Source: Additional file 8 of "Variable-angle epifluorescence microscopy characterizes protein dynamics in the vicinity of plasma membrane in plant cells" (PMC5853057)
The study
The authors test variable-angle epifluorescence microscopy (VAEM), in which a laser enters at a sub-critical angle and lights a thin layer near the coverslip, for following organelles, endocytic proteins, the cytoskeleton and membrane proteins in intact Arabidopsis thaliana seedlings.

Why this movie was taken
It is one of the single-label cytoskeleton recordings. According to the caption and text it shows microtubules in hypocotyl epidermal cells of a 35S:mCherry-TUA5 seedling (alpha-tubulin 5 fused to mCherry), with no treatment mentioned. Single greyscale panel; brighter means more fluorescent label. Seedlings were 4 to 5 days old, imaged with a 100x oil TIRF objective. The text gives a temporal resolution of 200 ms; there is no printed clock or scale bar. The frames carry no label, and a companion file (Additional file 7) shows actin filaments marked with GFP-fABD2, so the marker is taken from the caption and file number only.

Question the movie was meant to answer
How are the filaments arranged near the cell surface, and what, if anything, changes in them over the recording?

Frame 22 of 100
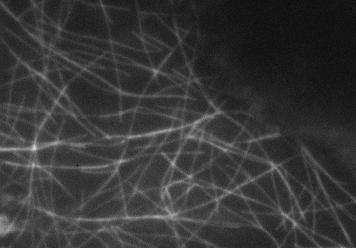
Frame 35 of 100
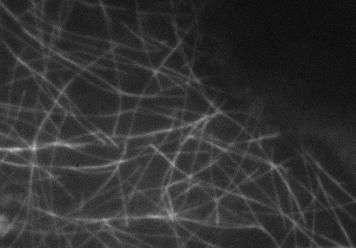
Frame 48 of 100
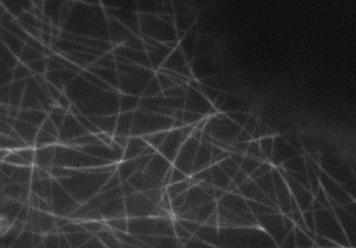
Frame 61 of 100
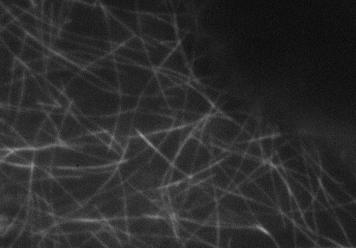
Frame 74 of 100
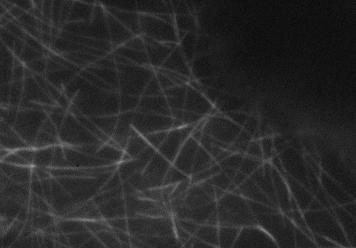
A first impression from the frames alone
A growing tip meets a curved filament and appears to bundle along it, a counterexample to the crossover rule. Seen: a faint tip advances beyond the lower bundle (about frames 22 to 37) and reaches the curving strand. Near frame 40 the meeting point becomes one of the brightest structures in the field, and the brightness then spreads along the curve through about frames 54 to 80. Later the straight feeder fades while the bright arc persists. Established: shallow-angle encounters of plant cortical microtubules tend to zipper. Inference: tip-led bundling, then loss of the trailing part, so that the bundle outlives the filament that delivered its member. The notes do not describe this event and conclude that most encounters ended in crossover.

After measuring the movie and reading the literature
Growing microtubule joins a curved strand and slows
In one event, a growing plant microtubule reaches a curved strand and a bright front then moves along that strand, slowly at first and then faster, with more brightness than the visible incoming filaments account for.

What could not be tested comes first. This is one event in one cell, in one channel, without depth information, and no second microtubule movie exists. Crosslinking, filament polarity, depth and the true clock are all untested.

Plant cortical microtubules meet one another constantly. Below about 40 degrees a newcomer usually turns along the older filament; above that it crosses or shrinks (PMC4715342). The question was whether the lower right shows such bundling and breaks a rule.

The event is real. A tip advances at about 1.2 pixels per frame, leaves one intensity step behind it, and reaches a bend at frames 37-40. Brightness then spreads along the curved strand in strict order, from frame 40 at the bend to frame 77 near the margin. The strand does not brighten all at once, and nothing above noise appears on the straight extension. Those were the two refutations the first reader named, and neither occurred. The feeder later fades while the arc remains.

The simple story fails elsewhere. The first reader's own test, one added filament unit, came out against it: the peak gain is nominally three to four units, and about two more than all three visible incoming filaments supply. A weak front was already moving from about frame 20, where a steeper filament had joined. A faint line already linked feeder and arc, so the tip may have followed a track. The local angle is 35-42 degrees, borderline, not the 30 I first gave.

The front creeps at 0.27 pixels per frame, then runs at 0.95. That could be several ends queued behind a slow leader, but an ordinary single tip in the same field also has slow spells, so slowing alone proves little. The profile widened at the bend, and this method's illumination depth varies across the field; both leave room for a depth contribution to the brightness.

I keep co-alignment of more than one growing end onto an existing strand, at about 0.6. It is not a counterexample: shallow-angle bundling is the established outcome.

The paper says growth was apparent without obvious assembly or disassembly, and its Figure S5 prints the bright bend unmarked. Stalling on contact is known in Arabidopsis, and collective growth in bundles or coupled pairs is known in vitro. What remains new is a slow-then-fast intensity front in one event.

Speeds stay in pixels per frame. The stated 200 ms would make growth several times the usual plant rate (established knowledge), so the clock is probably wrong for this file.

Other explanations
(a) Change of depth or illumination at the bend. As sole cause about 0.15; as a contributor to the amplitude about 0.45. For: unexplained two units, wider profile at x=260; the source says illumination depth varies across the field in VAEM. Against as sole cause: ordered front and unchanged strand ahead of it.
(b) One stalled end that keeps polymerising and stores length out of plane, later released. About 0.1. For: excess accumulates at about 160/frame, close to one or two tips at feeder speed, then levels off. Against: no bow or loop resolved, centre shifts mostly under 1 px.
(c) New microtubules nucleated on the arc. About 0.1: it would supply the missing units; cannot be separated from several incoming tips.
(d) Drift or bleach-scaling artefact. About 0.03: drift small, raw rise present.
(e) Simple crossover. About 0.02: nothing above noise on the straight extension.

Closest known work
Nearest: PMC4715342 (opened, passages): below about 40 degrees an incoming plant microtubule bundles, above that it crosses or shrinks (crediting Dixit and Cyr); also one that stalls on contact and bends, presumably by continued polymerisation. Same: co-alignment and stalling. Differs: bundling events excluded from its counts; no slow-then-fast front.
PMC3578873 (opened, passages): MAP65 bundles in vitro grow collectively; growth rate unchanged. 
PMC7290007 (opened, passages): ends inside plant bundles; growth in individual bundles similar to complex ones. 
PMC10752587 (opened, passages): in vitro, mechanically coupled microtubule pairs grow in coordination and show pauses; tension suppresses pauses. Same: coupled or paused growth. Differs: no plant cortex, no pile-up.
Dixit and Cyr original not opened. Left as new: only the intensity front in one event, slow then fast, with about two units unexplained.

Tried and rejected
Simultaneous brightening: rejected. Drift: rejected. Bleach scaling: rise survives four treatments including none. One-unit increase: rejected at the peak. Feeder as only source: rejected. My first angle of 30 degrees: replaced by 35-42. Slow front as unique to the bundle: rejected, control tip also slows. Cell wall under the feeder: rejected, filaments cross it. A second control kymograph, on the central growing filament, missed it and gave no signal, so it counts for nothing. Absolute speeds withheld: Fig. S5 bar gives about 0.127 and Additional file 1 0.16 micrometres per pixel, and 200 ms frames would imply about 38-57 micrometres per minute for the feeder's order of speed (my arithmetic).

